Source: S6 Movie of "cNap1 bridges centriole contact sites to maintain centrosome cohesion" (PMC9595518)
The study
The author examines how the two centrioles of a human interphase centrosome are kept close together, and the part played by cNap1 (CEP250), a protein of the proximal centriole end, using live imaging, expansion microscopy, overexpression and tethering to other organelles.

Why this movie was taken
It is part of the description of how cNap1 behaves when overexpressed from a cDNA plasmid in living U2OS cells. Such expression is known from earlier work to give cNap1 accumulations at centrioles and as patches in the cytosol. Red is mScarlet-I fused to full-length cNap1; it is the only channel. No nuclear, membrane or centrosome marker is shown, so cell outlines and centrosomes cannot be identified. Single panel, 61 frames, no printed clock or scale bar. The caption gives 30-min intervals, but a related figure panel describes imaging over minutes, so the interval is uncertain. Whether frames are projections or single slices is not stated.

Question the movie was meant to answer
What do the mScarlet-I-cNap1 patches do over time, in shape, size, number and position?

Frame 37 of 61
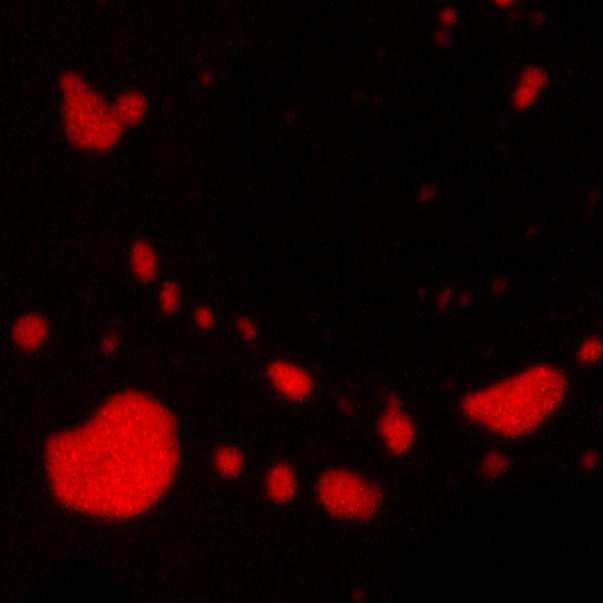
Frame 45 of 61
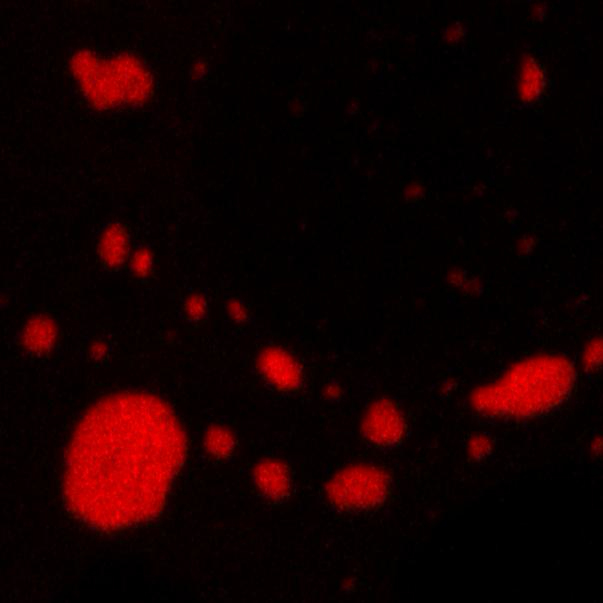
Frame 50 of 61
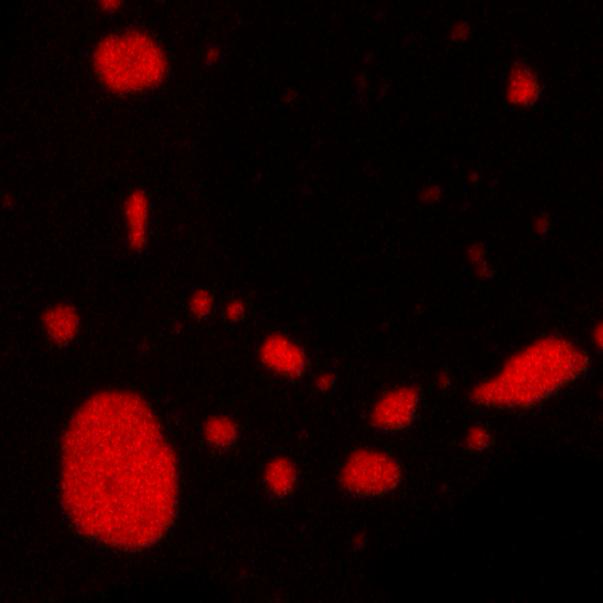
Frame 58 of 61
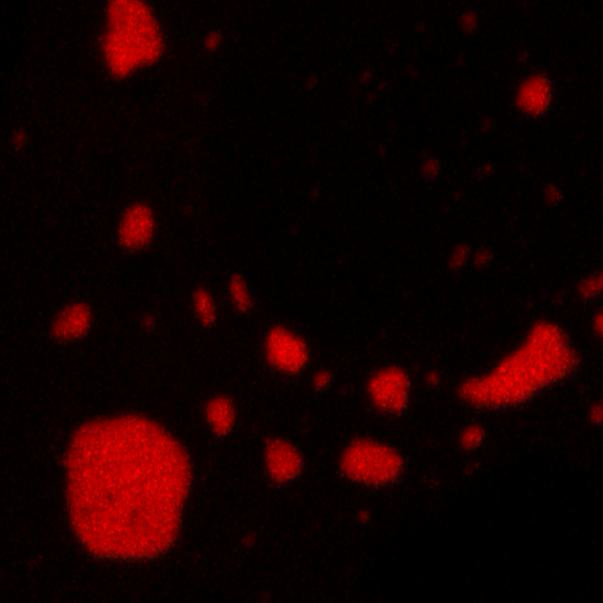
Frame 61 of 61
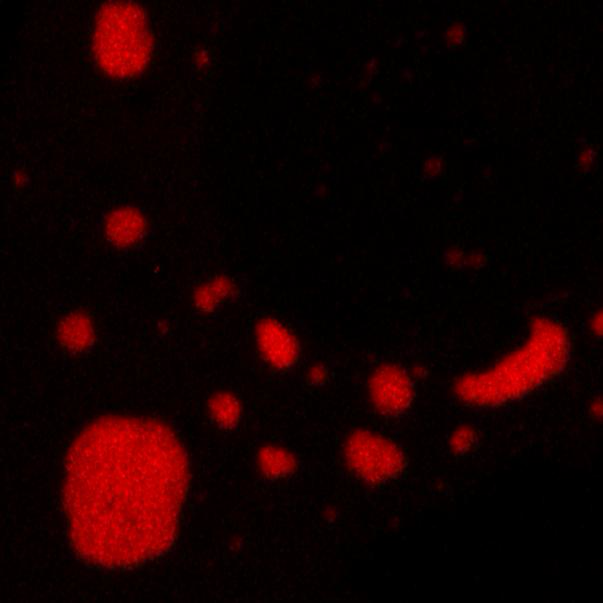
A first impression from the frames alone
A cleft with a dim seam nearly cuts a fused condensate, then heals. Seen: the body is nearly round at frame 50, opens a broad hollow at frame 52, shows a narrow cleft continued by a dim seam with a pointed far lobe at frame 54, and is one body again by frame 55. Inference: a thin structure such as a filament bundle, membrane tubule or organelle may cut into the fluid and leave. A less obvious option is that the seam reopens an incompletely mixed boundary between former fusion partners, which would make the material viscoelastic with a memory of fusion and not a simple liquid. It is the closest any large body comes to division here.

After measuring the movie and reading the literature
Protein blob briefly notched, then whole again
In one event, a large blob of the overexpressed centriole protein cNap1 opens a notch continued by a faint line, seen in full in one image, and is a single blob again about ten seconds later as it meets another patch; what caused it cannot be told from this one-colour movie.

The cause of this event cannot be tested here: the movie has one colour, no depth, and the event happens once, in one body of one cell.

What is seen is as follows. Overexpressed cNap1 forms cytoplasmic bodies that fuse and change shape. One body, made from three patches at about frames 36-37, opens a notch on its upper side in frames 52-54, and in frame 54 a dim line continues it through most of the body. The line is real in that image: it has the deepest full-width dip of 135 body-frames, 0.161 against 0.103 for the next, though those frames come from a few bodies, and a shorter filter ranks it only third of 254. The measure recovers artificial lines of 20% depth but not of 10%, so fainter lines in other frames would be missed. Compression did not create it.

The first reader's account needs correcting. When the body looks whole at frame 55 it also touches another patch, with which it merges. That step is the second largest shape change of 202 steps, so spontaneous healing is not shown. The pace is seconds: S3D Fig follows another body of this movie, and its panels 0.85 min apart fall on every fifth frame, giving about 10 s per frame, not the caption's 30 min.

Is the line an old boundary between fusion partners? It cuts off 37-44% of the signal, while the partner on that side had supplied 16-18%, so the simple form is unlikely. Two measurements leave it open: brightness differences in another fusion take some 200-300 s to fade, longer than the 175 s here, and the notch lies where the fusion cleft had drifted.

The likeliest account, at about even odds, is that something unlabelled indented or folded a soft body. Against it, nothing is seen at the notch, and the notch does not clearly face the direction of travel. An overlap of lobes in depth is the main rival, and I cannot separate the two.

The paper cites this movie for shape changes and cohesion, without mentioning a cleft, and Figs 3, 4 and S3 show none. It calls the changes independent of coalescence, yet S3D starts while a fusion is relaxing. The nearest known result is ER tubules at granule division sites; microtubules deforming stress granules in the same cell line is also known. What is left is one example of a known kind of behaviour in a cNap1 body.

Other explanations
1. Optical or 3D effect (fold, tilt, or motion during acquisition, with two lobes overlapping): about 30%. For: full seam in 1 frame, closure in about 10 s, unusually large shape change 54-55, projection or slice not stated. Against: stable summed signal. Needed test, 3D stacks, is not available; cannot be separated from the first explanation.
2. Reopening of an unmixed boundary between fusion partners: about 10%. Needed test, two-colour partners, cannot be run; brightness cannot label them (cores 161 and 164 at frame 36). Against: the seam cuts off 37-44% of the signal for four thresholds and seam shifts of 3 px either way, while the right partner was 16-18% and the small one 5-8%; the notch had nearly gone at 47 and 49-51. For: in the one other large fusion, end-to-end brightness contrast falls from about 0.11 to 0.01 over roughly 200-300 s, and the cleft comes about 175 s after fusion (thickness and saturation may affect this). The notch direction drifts from the fusion cleft (26-53 degrees, frames 37-42) to the top (84-119, frames 43-48) and it reopens there (66-109, frames 52-54).
3. ER tubule or filament actively cutting the body: a special case of the first explanation, about 10% within its 50%; no marker.
4. Compression or noise: about 3%. The remaining 7% is unassigned.

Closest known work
Nearest: PMC10088059 (opened in passages): ER tubules mark P-body and stress-granule fission sites, some touching before the neck forms. Same: a narrow cut across a condensate on a ten-second scale. Differs: ER labelled, division completed, other condensate. Left as new: only that one cNap1 condensate shows a transient cleft without dividing, cause unknown.
PMC9106579 (opened in passages): microtubules adhere to stress granules in U2OS and shapes match gaps in the network. No transient cleft in the passages read.
PMC9595518 (source, opened in passages): shape changes and coalescence of these patches; no cleft.
PMC10191439 (opened in passages): stress granules have non-spherical base shapes and act as viscoelastic droplets; fluctuation statistics, not a cleft.
PMC7779554 (review, opened in passages): stress granules split during disassembly; cytoskeleton and motors matter.
PMC11788481 (search result only): simulated kinetic arrest of condensate fusion.

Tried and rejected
Compression as the source: simulations reached at most 0.046 against 0.172. Noise: ranked against all bodies, with an injected-seam control that works at 20% depth and fails at 10%. Notch as a leading-face obstacle effect: weak, 12 steps. Seam as the old partner boundary in its simple form: lobe share does not match at any threshold or shift tried. Brightness as a partner label: partners too alike. Seam filter in S4, S5 and S8 not run: patches too small. Spontaneous healing: not supported, because a new contact coincides.

